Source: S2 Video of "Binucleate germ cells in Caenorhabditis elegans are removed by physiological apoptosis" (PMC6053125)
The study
The authors use live imaging, immunostaining and electron microscopy to examine the cell biology of germ cells that die by apoptosis in the adult hermaphrodite gonad. The germline is a syncytium: its "cells" open onto a shared central core. Somatic sheath cells cover most of the gonad and are phagocytic.

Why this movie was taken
It follows two germ cells the authors identify as apoptotic (both marked X) near the gonad loop, where oogonia enlarge, in a live, anaesthetised wild-type adult. Red: germ cell membranes (mCherry::PH). Green: a sheath cell reporter; the frame label reads "sheath actin" but the caption says CED-1::GFP, so its exact identity is unsure. Distal is left, proximal right. A window that opens at bottom left shows only the green signal associated with the marked cells. The printed clock runs from 00' to 52' (minutes), 29 frames, about 2 min apart if evenly spaced. No scale bar.

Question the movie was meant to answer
How do the size and shape of the marked cells, and the sheath signal around them, change over time, and how do any changes relate in timing?

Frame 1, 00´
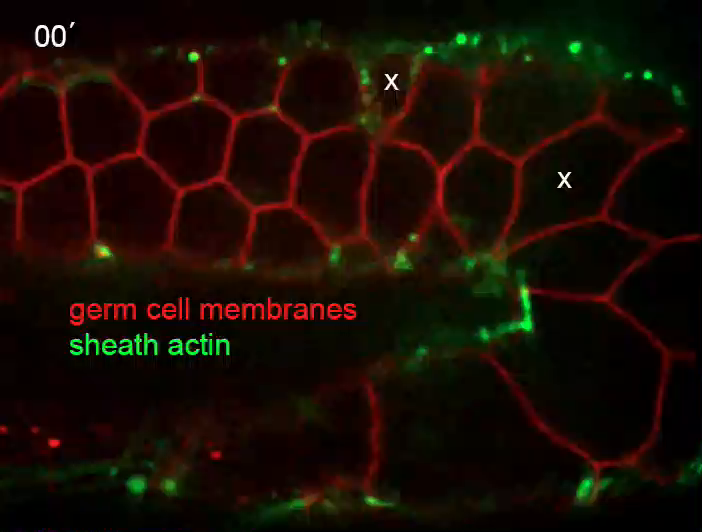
The adult gonad arm is turning syncytial germ cells into oocytes, and near the loop it also discards some of them. Here germ cells enlarge from closely packed polygons distally to the big oogonia around the bend, their shared borders outlined by mCherry::PH. From other work, many germ cells in this region die by CED-3 caspase-dependent apoptosis even in healthy worms, probably after donating cytoplasm through the common core. Sheath cells recognise the corpses partly through the receptor CED-1, then engulf and digest them. The sheath reporter lines the gonad surface and reaches inward at some germ cell junctions; whether it reports actin or CED-1, it shows where sheath cells contact the germline.

The two marked cells start in different states. The distal one, against the outer surface, is narrower than its neighbours, and patchy sheath signal already runs down its sides, mainly the distal side, and gathers at its inner tip, so sheath processes have probably begun to wrap it. The proximal one is large, with smooth borders and almost no sheath signal except near its inner corner; by shape alone it passes for a healthy oogonium. The movie can therefore test whether shrinkage precedes, accompanies or follows sheath enclosure.

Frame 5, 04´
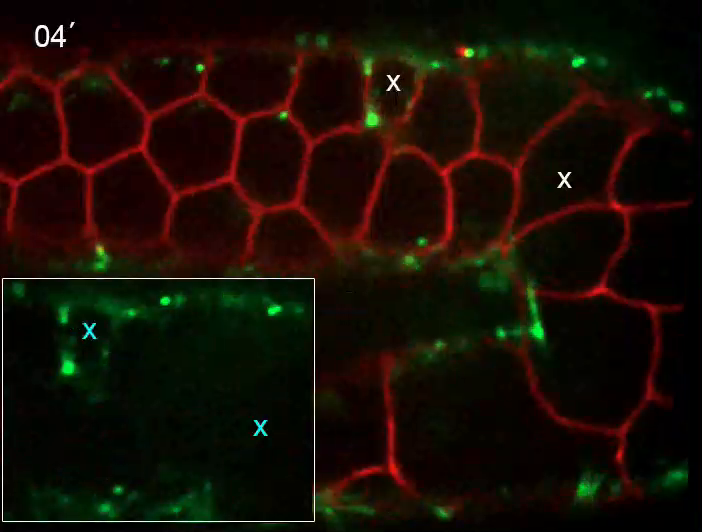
Sheath cells appear to be strengthening their hold on the distal dying cell while the proximal one remains without sheath signal. Along the distal cell's flank, the patchy reporter gives way by 02´ to a bright focus at the inner corner, which is stronger at 04´. Signal also marks the outer corner on that side, and faint spots line the proximal side. The sheath process is probably concentrating reporter where it presses inward between germ cells: actin would suggest active protrusion, CED-1 receptor clustering on the corpse. The cell has not clearly become smaller, so this redistribution occurs without obvious further shrinkage.

The proximal cell is still large and smooth-sided, with almost no sheath signal along most of its border. Its outline shifts, but so do those of nearby healthy cells and oocytes, so slight tissue or focal movement is likelier than shrinkage; that movement could also account for some of the brightening at the distal cell.

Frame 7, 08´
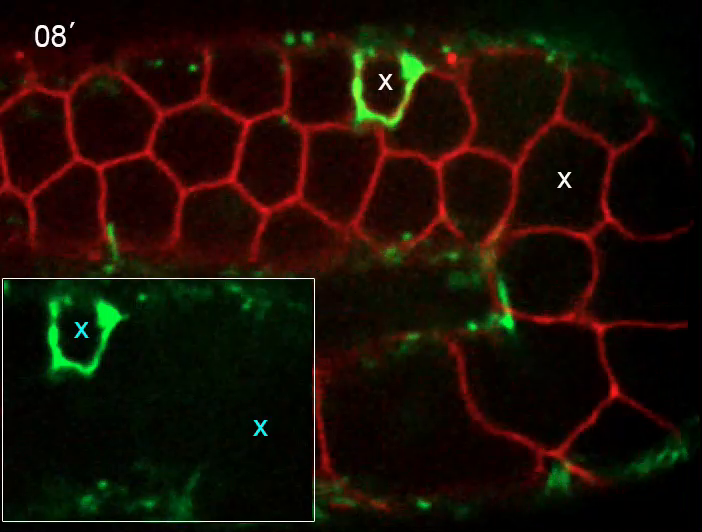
Sheath cells have now enclosed the distal dying cell on both flanks and across its inner end. At 06´ the reporter already forms separate stretches along the distal side and a short bar across the inner end, with a growing accumulation at the outer proximal corner. By 08´ these join into a continuous, much brighter cup, open in this plane only toward the gonad surface, where the sheath itself lies. Sheath processes have probably spread and met beneath the corpse, though enrichment of reporter in processes already there would look similar. Tissue or focal movement alone is unlikely: the 06´ rise came before the larger shift, and other sheath sites did not brighten this way. The cell has shrunk little, if at all, so enclosure here precedes any major shrinkage within the movie.

The proximal cell still recruits no visible sheath signal. Its section is more compact, but neighbouring oogonia changed shape too, so this is not yet convincing shrinkage.

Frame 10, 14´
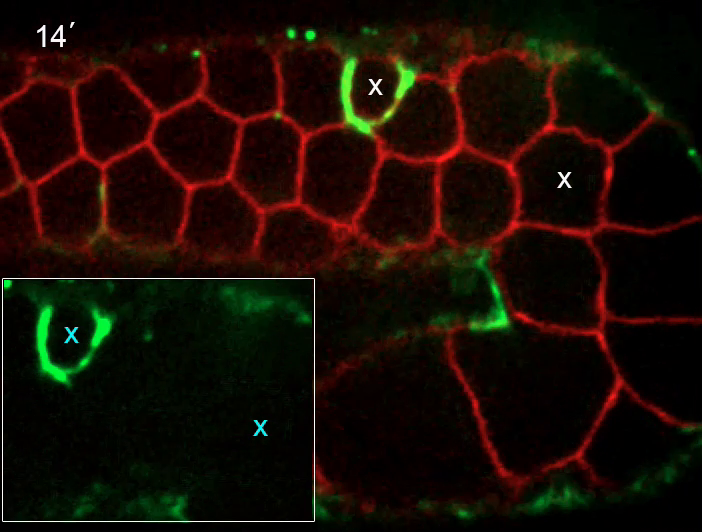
The sheath cells keep the distal dying cell enclosed, and the wrap is now remodelling rather than advancing. The angular cup of 08´ becomes smoother and rounder by 12´. At 14´ the reporter forms a thick band along the distal flank and inner end, while the inner part of the proximal flank is thinner and patchier. The corpse has lost its corners without clearly shrinking, probably because it is losing its junctional pull on neighbours, because the sheath is tightening around it, or both. The uneven reporter could mean local actin or receptor turnover, or a slightly different optical section, so it need not mean the wrap is retreating.

The proximal cell still has no sheath wrap. Its section is now about a fifth smaller than at 00´, but its outer neighbour has lost about as much and other unmarked cells average a tenth, so true shrinkage is possible rather than shown. Farther distally, a sheath process pushes deeper between two unmarked germ cells: its signal lengthens from 08´ to 12´ and lies along the shared border at 14´. It surrounds neither cell, so sheath contact alone does not lead to enclosure within this interval.

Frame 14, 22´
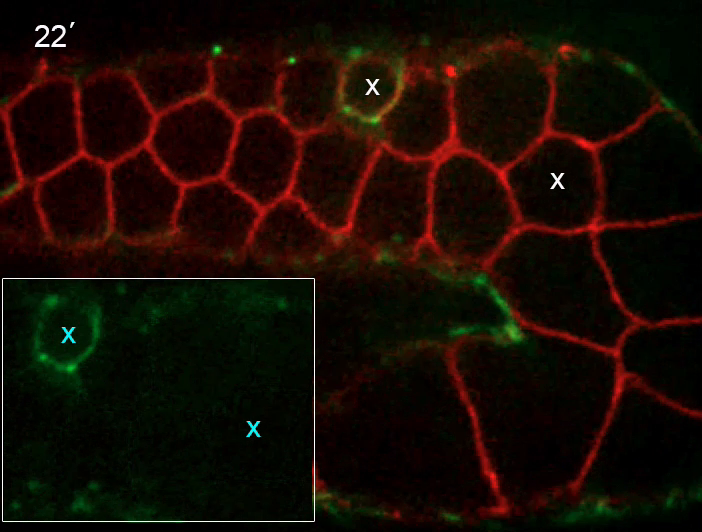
The sheath cell is losing its strong signal around the distal corpse while the wrap itself remains. The bright cup persists at 16´, breaks into stretches by 18´, and by 20´ becomes a thin, faint ring that also crosses the outer side; at 22´ the faint ring is still there, with small brighter foci at the inner end. The ring persists as it dims, which argues against the wrap retreating. If the reporter is actin, the loss fits disassembly after phagosome closure; if CED-1, it fits receptor recycling from the phagosome, known from other corpses (PMC9388098). Neither is proven, because sheath signal at the bend also falls by about a third over these frames, so bleaching or a focal shift probably contributes.

The corpse is now nearly circular, and weak sheath signal lies between it and the neighbours' junction, so it has probably lost that attachment. It is still not clearly smaller: enclosure, too, seems to precede major shrinkage.

The proximal cell remains unwrapped, but it has probably begun to shrink: its section is about a quarter smaller than at 00´, while unmarked germ cells average less than a tenth and its immediate distal neighbour has enlarged. Some unmarked cells farther distally lose nearly as much, so focal drift may explain part of it.

The sheath process between the two unmarked distal cells has faded from their border without enclosing either.

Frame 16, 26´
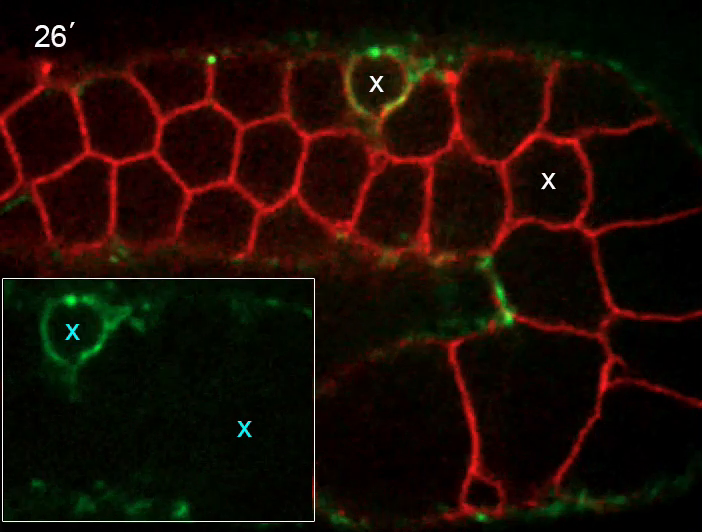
The sheath cell has re-enriched its reporter around the distal corpse. By 24´ the thin ring becomes a bright, beaded one on nearly all sides, while the signal at the bend hardly changes; by 26´ it is again thinner and smoother. Such a pulse fits renewed actin assembly or receptor clustering on an enclosed corpse, so neither the fading by 22´ nor this return can date phagosome closure. At 26´ a wedge of sheath signal also leaves the outer part of the corpse's proximal flank and runs along the gonad surface over the next germ cell, and a fainter tail leads inward from the corpse's inner tip. These are probably processes that still connect the wrap to the rest of the sheath. The corpse remains nearly circular, with little size change.

The proximal cell is now clearly shrinking. Its section has lost nearly two fifths since 00´, including about a sixth since 22´, which is more than any unmarked germ cell compared, and its inner proximal corner has separated from the junction it met at 22´. It still has no sheath wrap, so it shrinks without visible enclosure, although sections of several unmarked cells also fall somewhat and focal drift could contribute.

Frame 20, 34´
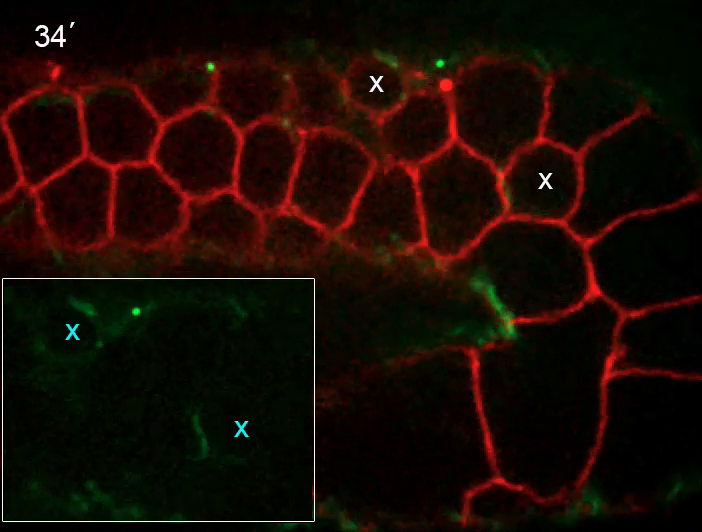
Sheath cells now reach the proximal dying cell: at 34´ a thin strip of reporter appears along its distal flank, where at most a faint trace existed at 32´. No process links this strip to the gonad surface in this plane, so it probably arrived from above or below. By then the cell has rounded up and its section is only about half that at 00´, while unmarked germ cells average about a seventh less and the adjacent distal one has enlarged. Most of the shrinkage therefore precedes visible sheath contact here, although a process outside the section could have touched the cell earlier and focal drift may exaggerate the loss. In other live tracking, preapoptotic germ cells likewise shrink well before they become corpses that sheath cells engulf (PMC11376560).

Around the distal corpse, the second pulse of reporter ends: the ring is already breaking up at 28´, is faint by 30´ and nearly gone by 32´, with a short stretch at the outer side at 34´. Sheath signal at the bend stays nearly level, so bleaching is unlikely. Repeated actin assembly and disassembly, or receptor clustering and removal, would fit, but surface membranes also dim, so a focal shift probably contributes. The corpse remains rounded and at most slightly smaller, so loss of signal does not mean it has been digested.

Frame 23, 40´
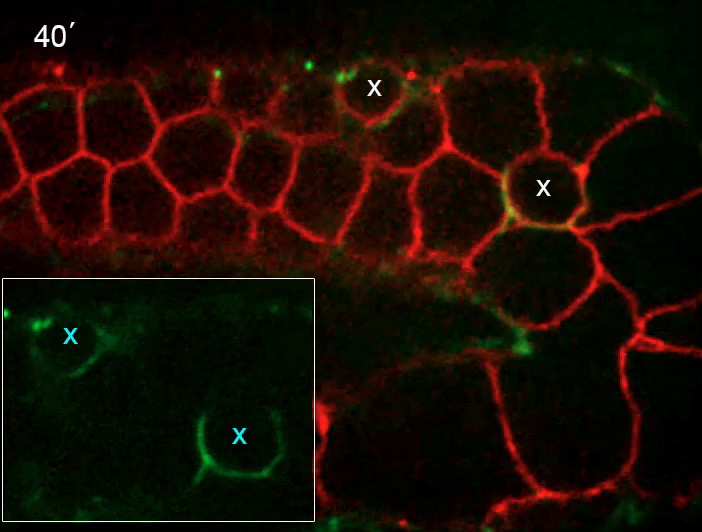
Sheath cells are now wrapping the proximal dying cell, and the reporter advances around it in order. From the strip on the distal flank at 34´, signal turns the inner distal corner and starts along the inner end by 36´, spans that end by 38´, and climbs the proximal flank by 40´, leaving only the outer border bare. This progression suggests a process spreading over the corpse, driven by actin assembly or guided by CED-1, though reporter enrichment in unseen thin processes remains possible. Sheath signal at the bend does not rise in parallel. A short tail leads from the inner distal corner between two neighbours, so the process may have entered along that junction rather than only from above or below, as I suggested. The cell rounds further but shrinks only slightly, so most of its visible compaction came before the wrap.

The distal corpse regains an uneven partial ring without becoming smaller; its membrane also sharpens, so refocusing may contribute to this third rise.

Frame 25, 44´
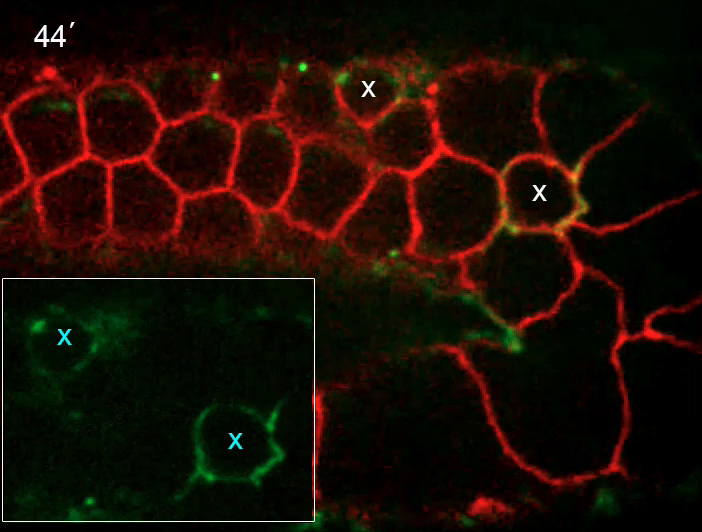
The sheath wrap now encircles the proximal dying cell in this plane. At 42´ the reporter strengthens along the proximal flank while the outer border stays bare. By 44´ a thinner, more even line crosses that border and completes the ring, about 10 minutes after the first strip appeared. Sheath processes have probably met on the outer side, but nearby germ cell outlines also changed between 42´ and 44´, so a focal shift may have exposed an existing process, and a ring in one section does not prove the phagosome has sealed. Short spurs now enter neighbouring junctions at the outer proximal corner as well as the inner distal tail, suggesting that sheath processes reach the corpse by more than one route. The corpse is no smaller than at 40´, so enclosure again advances without rapid shrinkage.

Around the distal corpse, the wrap signal stays weak and uneven, a beaded ring at 42´ and at 44´ a faint one with an outer distal focus and diffuse signal proximally; overall it is little changed from 40´. Its section is narrower and pointed inward, but refocusing could explain this.

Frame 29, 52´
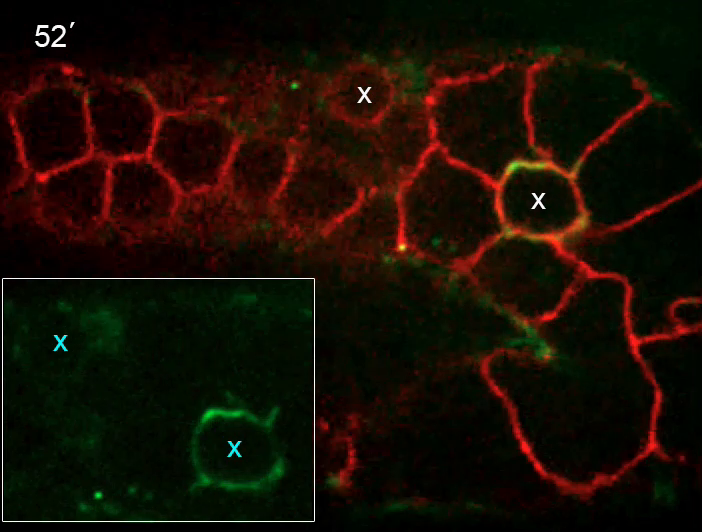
The sheath cell keeps the proximal corpse enclosed and is now redistributing reporter around it. The outer stretch, the last to close, persists from 44´, then strengthens at 50´ to become the brightest part by 52´, while the flanks thin and the inner distal tail shortens. That persistence makes a real wrap likelier than a momentary focal exposure, though sealing remains unproven. Local actin assembly or CED-1 clustering could explain the shift. The corpse does not shrink further, so its main visible compaction still precedes enclosure.

The distal corpse's wrap signal climbs from its weak level at 44´ to bright outer arcs at 46´ and 48´, its strongest since 28´, before the ring thins at 50´ and disappears by 52´. Nearby germ cell membranes also fade at 52´, so a focal shift probably contributes and the loss does not show digestion. Its outline is round again, so the pointed narrowing at 44´ was not lasting shrinkage. Both corpses are therefore still present and undigested at the end, and reporter around an enclosed corpse can rise and fall without rapid loss of size.

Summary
The gonad's germ cells enlarge toward the loop while some die, and somatic sheath cells surround the dying ones with thin processes. The distal dying cell was already narrow and partly contacted at 00´. Sheath reporter formed a bright cup around it by 08´, then a ring at about 20´ as the cell rounded. The ring dimmed, brightened at 24´, faded by 32´, recovered weakly from 34´ to 44´, peaked again at 46´ to 48´ and was lost at 52´, with little lasting change in cell size.

The proximal cell began large, angular and unwrapped. Its section was about a quarter smaller by 22´, nearly two fifths smaller by 26´ and halved and round by 34´. Sheath signal touched its distal flank at 34´, spread across its inner end and up its proximal flank by 40´, closed a ring in this plane by 44´, and persisted to 52´. From other work, CED-1 helps recognise corpses and triggers the actin rearrangement that engulfs them (PMC3656144); this reporter could show either. Neither corpse was visibly digested.

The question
The movie answers partly. For the proximal cell, most shrinkage and rounding precede visible sheath contact: half its section is lost by 34´, when the first strip appears, and wrapping from 34´ to 44´ adds only about a tenth of what remains (22´, 26´, 40´ and 52´ show the sequence). Unmarked germ cells average about a seventh smaller by 34´, some losing a quarter while the adjacent distal one enlarges, so focal drift explains part of the fall but not most of it. In the same study's movie of a ced-1 mutant, a dying cell also shrinks by about a third while its neighbours do not, so shrinkage does not need CED-1. Live tracking elsewhere finds germ cells shrinking one to two hours before corpses are visible (PMC11376560). The distal cell was small and contacted from the start, so its shrinkage phase was probably missed; it rounds during wrapping, 08´ to 26´. Single sections and focal drift prevent volume measurement, unseen contact above or below is possible, and two cells cannot establish causation.

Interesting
First, reporter around the distal corpse rises and falls about three times, peaking at 08´ to 16´, 24´ and 48´. This could mean repeated actin assembly or receptor recruitment on an enclosed corpse. I am fairly sure of the second pulse, because signal at the bend hardly changes then. I am less sure of the others: bend signal more than halves over the movie, so bleaching or focus affects slow trends, and the last loss coincides with fading membranes. Z-stacks with separate actin and CED-1 markers, and a uniform sheath membrane marker, would test it.

Second, tails and spurs join the proximal wrap to neighbouring germ cell junctions (40´ to 52´). Sheath processes may use these junctions as routes to interior corpses, possibly from several sides. The connections are clear, their direction of growth less so. Volume imaging or serial electron microscopy, with single sheath cells labelled, could trace them.

Third, a sheath process lengthens between two unmarked germ cells (08´, 14´) and has faded from their border by 22´ without enclosing either. Contact may be routine surveillance, with enclosure needing a corpse signal. This is tentative, since a focal shift could hide the process; long tracking with a phosphatidylserine sensor, compared in ced-3 mutants, would test it.

